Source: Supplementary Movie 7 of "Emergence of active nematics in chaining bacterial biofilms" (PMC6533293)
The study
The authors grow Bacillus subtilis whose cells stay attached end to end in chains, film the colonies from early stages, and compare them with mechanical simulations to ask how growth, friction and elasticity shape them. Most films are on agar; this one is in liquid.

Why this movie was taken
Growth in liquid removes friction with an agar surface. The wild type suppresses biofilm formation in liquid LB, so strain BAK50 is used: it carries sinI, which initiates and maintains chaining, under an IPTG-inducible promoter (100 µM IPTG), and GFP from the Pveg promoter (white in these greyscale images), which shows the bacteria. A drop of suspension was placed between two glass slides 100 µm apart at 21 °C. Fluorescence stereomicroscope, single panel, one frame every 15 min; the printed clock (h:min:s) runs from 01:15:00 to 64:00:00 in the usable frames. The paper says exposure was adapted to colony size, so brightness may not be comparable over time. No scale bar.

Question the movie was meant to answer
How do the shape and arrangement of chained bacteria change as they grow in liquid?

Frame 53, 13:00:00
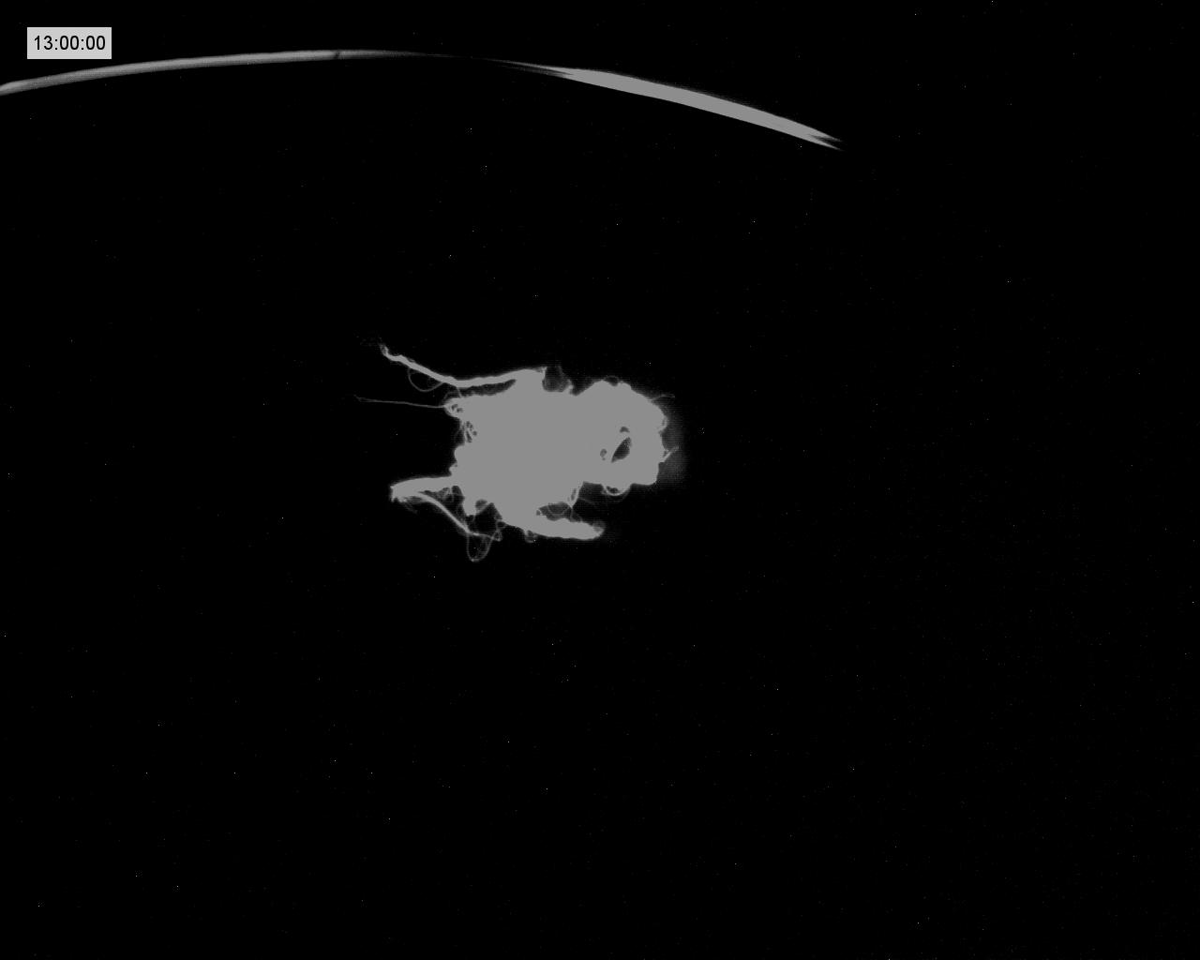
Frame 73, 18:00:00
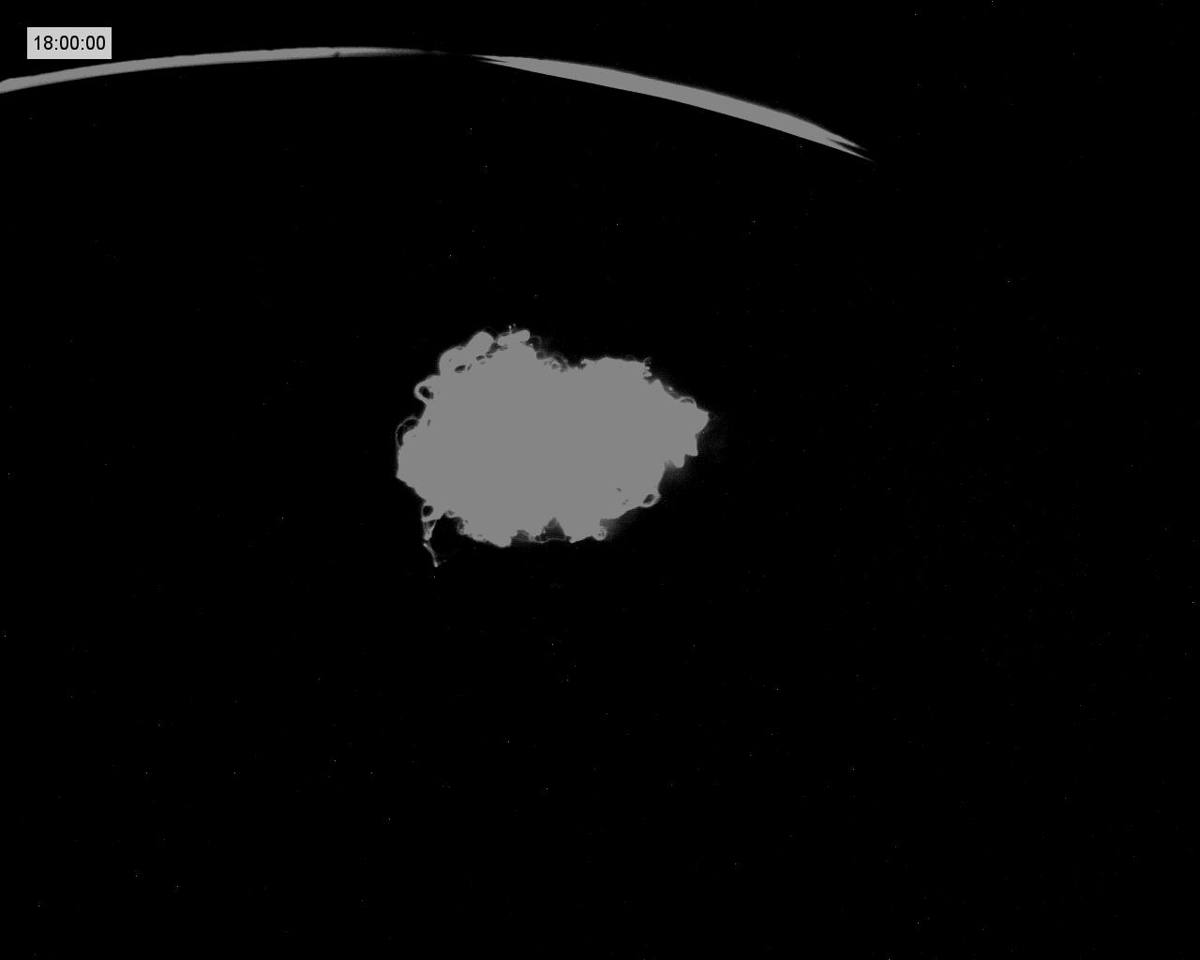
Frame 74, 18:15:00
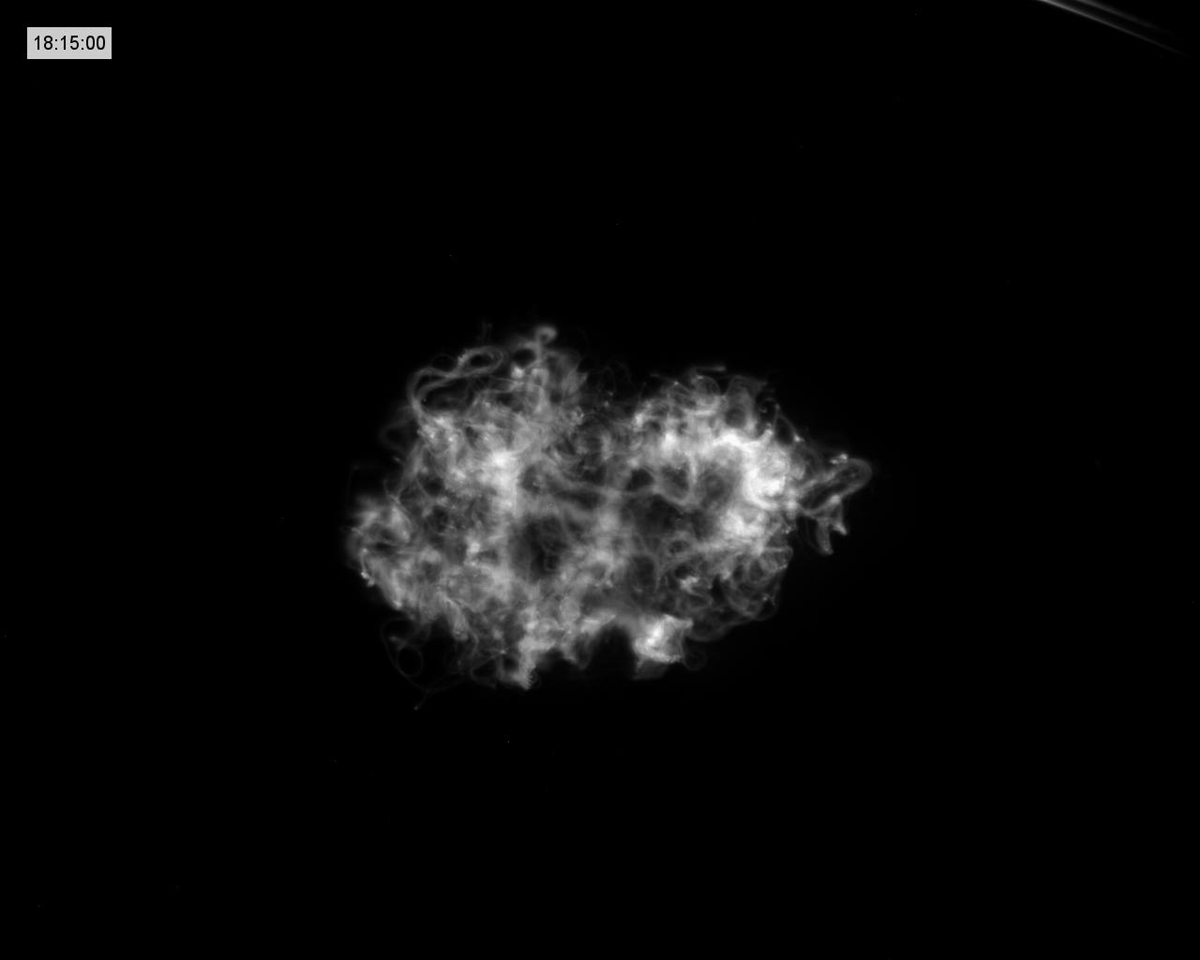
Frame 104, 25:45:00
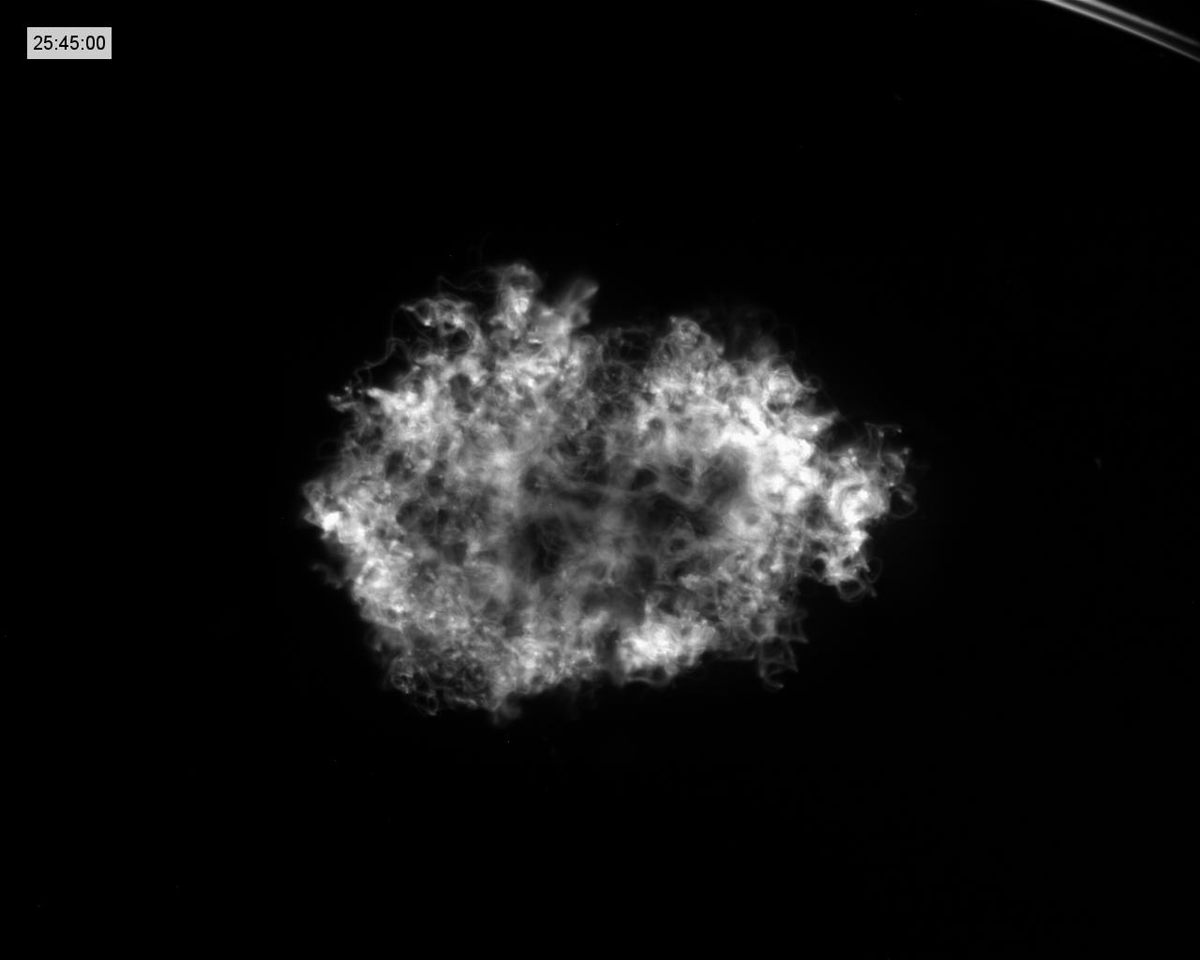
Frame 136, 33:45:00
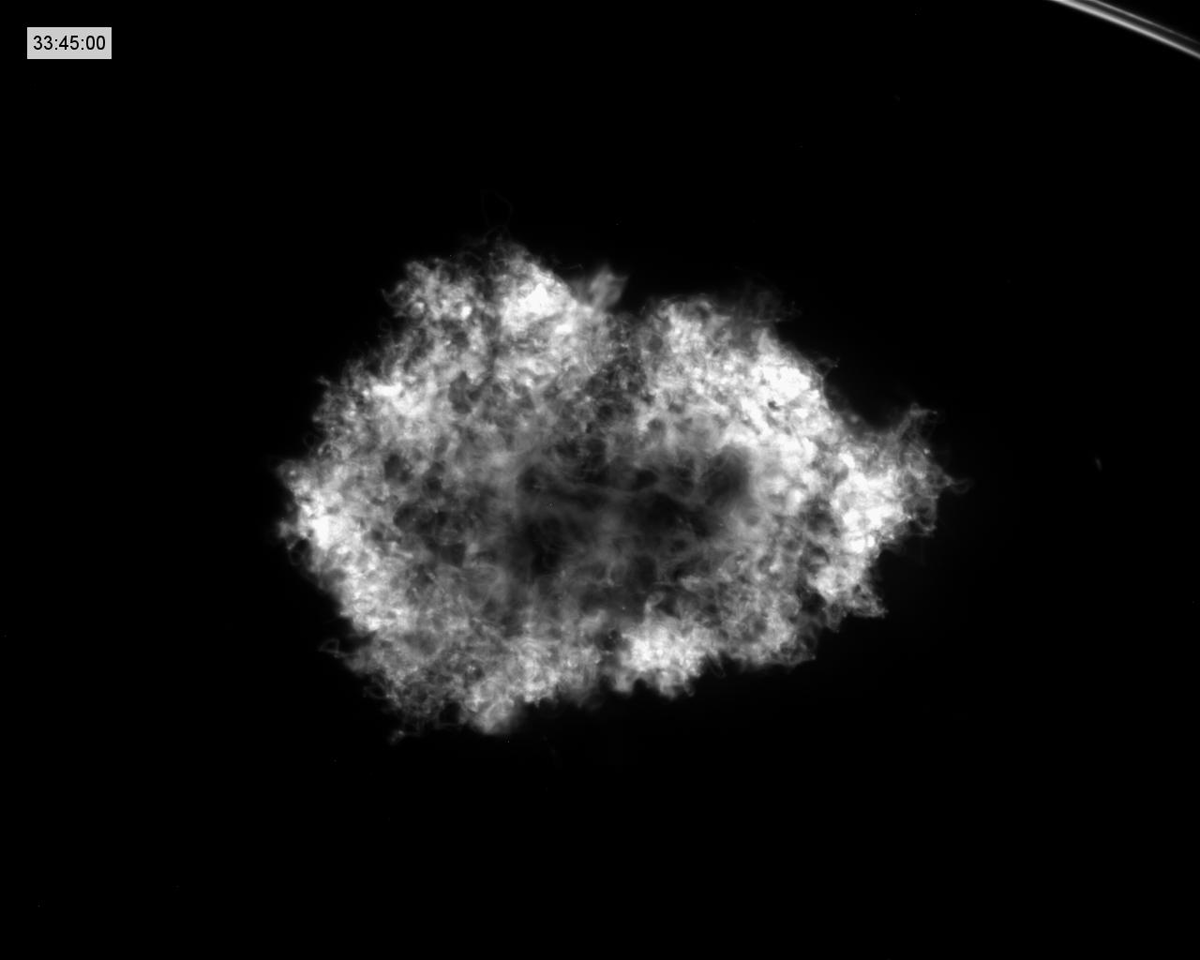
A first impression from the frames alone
The core stops rearranging hours before it starts to lose fluorescence. Central bundles and pockets already keep their positions and spacing from 18 h 15 min (frame 74), but core dimming becomes evident only from about 24 h. Earlier the rope's signal doubled in about 2.2 h, so several doublings would fit into this gap if core cells kept growing, and the mesh should have visibly crumpled. Either elongation stopped before GFP fell, perhaps through mechanical confinement or early limitation, or growth went into the depth direction or into dim pockets without shifting the bundles. The order (mechanical arrest, then physiological decline) bears on whether pressure or supply stops the cells first.

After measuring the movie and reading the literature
Bacterial tangle sets from inside, then fades
In one film of chained bacteria growing in a thin layer of liquid, the tangle stopped moving from its centre outward, and where both events could be seen, regions mostly stopped moving before they clearly dimmed; why they stopped was not tested.

The cause could not be tested: this film holds no measure of oxygen, nutrient, pressure or depth, and it is one colony.

The reader saw a core that stops rearranging by 18 h 15 min and dims only from about 24 h. The stillness is real. Core texture at frame 98 matches frame 74 at 0.96, against 0.48 in the rim, and core area changed by +0.3% (-0.3 to +0.8%) in six hours; the method recovers an imposed 5% stretch. The delay is not real for the deep core. It is brightest at frame 74 and has lost about 12% by 24.25 h; a 7% exposure-like step at 24.75 h makes fading conspicuous. Earlier frames are clipped, so both core onsets are out of view. The surrounding zone, 40-80 px deep, does hold its signal until about 22 h.

Farther out the sequence can be watched. Tissue sets from inside outward, and the moving layer thins from 60 px to nothing by 44 h. Of 368 tiles, 288 set in view, but 136 of these never dim by 10% and many clip. Among 120 unclipped tiles 119 set before dimming 10%. That sounds decisive and is not: random pairing gives 89%. A strict test (almost no texture change, 5% dimming) gives 133 of 164 against 62% by chance, with 31 against, and only 102 stay ordered after allowing for the two-hour window. Against the brightness peak there is no order at the strict setting (78 of 164). So setting tends to precede clear fading, and roughly coincides with the end of brightening.

The ordinary reading is an active outer layer. Set tissue does not brighten (x0.96 in 2 h), moving tissue does (x1.39, partly by arrival). The layer is about 75 um by the Fig. 2h bar (inference), close to a penetration depth and, awkwardly, to the slide gap. A stable GFP would fade late whether supply or pressure stopped the cells. Against a full stop, area rose 4% from 44 to 50 h and total signal kept rising.

The source paper prints the dark-centred colony without comment; its SEM of these bundles has no timing. On agar it reports a stationary centre with GFP still rising and blames stress. The agar films opened here mostly keep deforming and stay bright. A 2026 preprint describes interior loss of a Pveg reporter, a narrowing front and a delayed sporulation wave in B. subtilis colonies. What remains new is a freezing map in one liquid tangle. Growth or oxygen reporters, fresh medium and a wider gap would decide the cause.

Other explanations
(a) Mechanical arrest first (entanglement or jamming between slides, decline after): about 15%. For: tissue mostly freezes before clear dimming; layer depth near the gap; SEM shows tight bundles wrapped by chains. Against: the outer rim slows to stillness beside open liquid; frozen tissue gains no signal. The lag does not discriminate, as stable GFP lags either cause; pressure was not measured. 
(b) Core keeps growing unseen, in depth or pockets, GFP dark for lack of oxygen or exposure lowered: about 12%. For: GFP levels off while biomass rises in PMC6037777; nothing here measures depth. Against: core area strain under 1% and texture match 0.96-0.98 over 6 h, when 2.2-h doubling would give about 6.6-fold material. 
(c) Bleaching, lysis or sporulation: likely contributors to the fade (PMC12919038 for sporulation), not separable here; do not by themselves explain freezing. 
(d) Display or exposure alone: about 8%. Steps are real and clipping affects 154 of 368 tiles, but neither makes texture freeze nor sends rim and core in opposite directions. Correcting the frame-100 step leaves the core decline (x0.88 by 24.25 h) and the order (134 of 145 against 81% shuffled, at 0.95 and 5%).

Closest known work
Nearest: PMC12919038 (opened at passages, 2026 preprint): B. subtilis colony biofilms with a constitutive Pveg reporter lose interior signal mainly through sporulation, the bright front narrows, and a sporulation wave follows the edge after a delay. Same promoter and pattern; differs in being a surface colony, with no texture-freezing clock in the passages read. 
PMC6533293 (source): stationary agar centre, GFP still rising. 
PMC9486643 (opened): chains inside the edge become laterally restricted and pile up while biomass rises. 
PMC12919227 (opened): model where biomass moves only where it grows, citing sector boundaries frozen in the bulk. 
PMC10079924 (opened): simulated active layer set by nutrient penetration. 
PMC6037777 (opened): GFP saturates in E. coli biofilm through oxygen shortage while biomass rises. 
PMC3871705 (opened): stable reporters overestimate the active region. 
PMC6411370, PMC12106844 (abstracts only): colony expansion set by mechanics rather than nutrients. 
Left as new: the freezing map in one friction-free liquid tangle, and its rough timing against fading.

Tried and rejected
Core order of onsets: unreadable, core already frozen and already fading at frame 74. Interior before frame 74: clipped. Subtractive offset as the cause of dimming: rejected, pixel regression changes slope (0.83 at frame 98) with a small intercept. The 151-of-152 tile count as strong evidence: withdrawn after shuffling gave 89%. The 0.84 arrest-dimming correlation: descriptive only, both follow position. Arrest before brightness peak: fails at the strict threshold (78 of 164). Jamming precedents: one search, nothing relevant.

